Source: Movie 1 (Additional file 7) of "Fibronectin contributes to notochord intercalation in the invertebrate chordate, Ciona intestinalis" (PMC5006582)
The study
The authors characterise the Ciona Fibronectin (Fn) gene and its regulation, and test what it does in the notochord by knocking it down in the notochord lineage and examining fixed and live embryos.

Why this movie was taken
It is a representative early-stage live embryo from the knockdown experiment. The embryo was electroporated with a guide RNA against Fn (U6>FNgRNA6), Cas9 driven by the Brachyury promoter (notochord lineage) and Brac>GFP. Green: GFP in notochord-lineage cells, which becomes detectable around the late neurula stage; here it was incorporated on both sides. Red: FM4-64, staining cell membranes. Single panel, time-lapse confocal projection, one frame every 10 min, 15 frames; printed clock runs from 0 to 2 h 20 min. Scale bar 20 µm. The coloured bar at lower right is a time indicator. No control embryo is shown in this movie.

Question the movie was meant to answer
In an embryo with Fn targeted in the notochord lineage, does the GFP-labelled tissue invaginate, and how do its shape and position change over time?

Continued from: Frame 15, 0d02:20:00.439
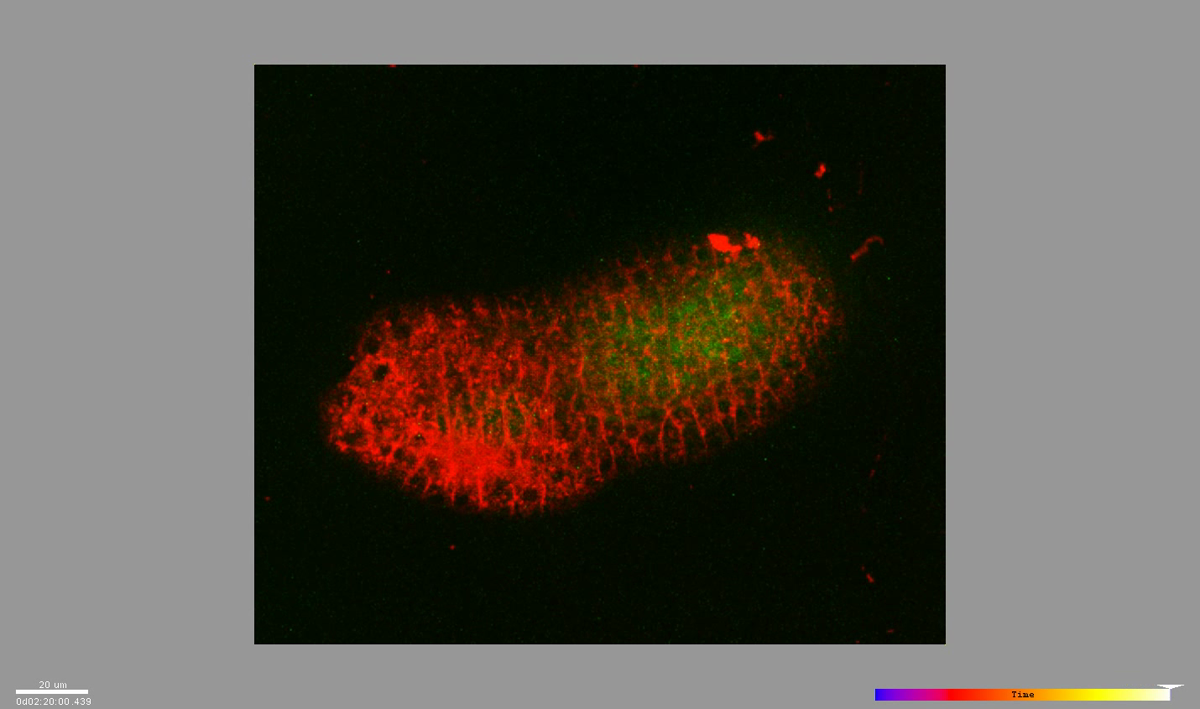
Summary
In normal *Ciona* embryos, notochord precursors invaginate beneath the neural plate and intercalate into a single-file rod, while the neural plate zips shut above them. Fibronectin could provide traction or boundary cues for the notochord.

At 0 min this embryo is a compact ovoid, with tapered cells converging on a central pit and faint, broad GFP in the middle. By 30 min, wedge-shaped cells face each other across a midline seam, and the convergence point then shifts toward the broader, probably anterior end, consistent with neural zippering. GFP dims by about half from 20 to 50 min as the seam closes, then recovers. The body lengthens from about 140 to 160 µm by 80 min, then stays near 145–150 µm as it slims, partly through rolling, and forms a trunk–tail boundary. From 90 to 120 min the tail GFP domain narrows from about 37 to 24 µm and brightens, then holds its shape to 140 min. At 110 min a smaller GFP patch separates from it in the trunk. An anterior opening, probably the neuropore, shows at 100 min, shrinks by 110 min, and may reappear at 140 min.

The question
The labelled tissue probably does invaginate, but it does not become a rod. The projection alone cannot show depth. A companion orthogonal section of this same embryo, covering 0–80 min, shows the groove above the GFP narrowing at 20 min and covered by 30 min, while the brightest GFP shifts from about 17 to 26 µm below the surface by 50–60 min. Overlying neural tissue growing thicker could account for part of this. In position, GFP goes from the centre of the ovoid to mainly the prospective tail by 70 min, partly because the body reshapes around it. In shape, it goes from a diffuse central patch to a block about 24 by 48 µm, too wide to look like a single file. This fits inward movement with incomplete intercalation after Fn targeting. However, rolling affects apparent width, the movie ends early, and without a matched control or proof of editing, the defect cannot be attributed to Fn loss.

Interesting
First, inward movement and single-file intercalation may separate here: the lineage sinks and condenses, then its block stops narrowing by 120–140 min. Fn may matter more for cells sliding between one another than for folding. In another movie from the paper, an embryo labelled on one side arranges its GFP cells into a near single file over a similar time, though its stage is not matched and it is not a true control. Confidence is moderate. Tracking cells in 3D in targeted and control embryos would test it.

Second, neural closure seems to proceed at the back while an anterior opening shows late, at 100 min and possibly 140 min. Neural zippering may need little notochord-derived Fn, or its last step may be slow. Confidence is low, since each opening lasts one frame and the embryo rolls. Timing closure with a junctional myosin reporter, against controls, would separate these.

Third, the trunk GFP patch is continuous with the tail domain until 100 min, then a discrete oval about 26 by 14 µm. Brachyury enhancers often drive ectopic expression in mesenchyme (PMC8814421), which would extend Cas9 beyond the notochord; displaced notochord cells are the alternative. Confidence is low. Co-labelling with notochord and mesenchyme markers, and genotyping sorted GFP cells, would identify them and show whether Fn is edited.

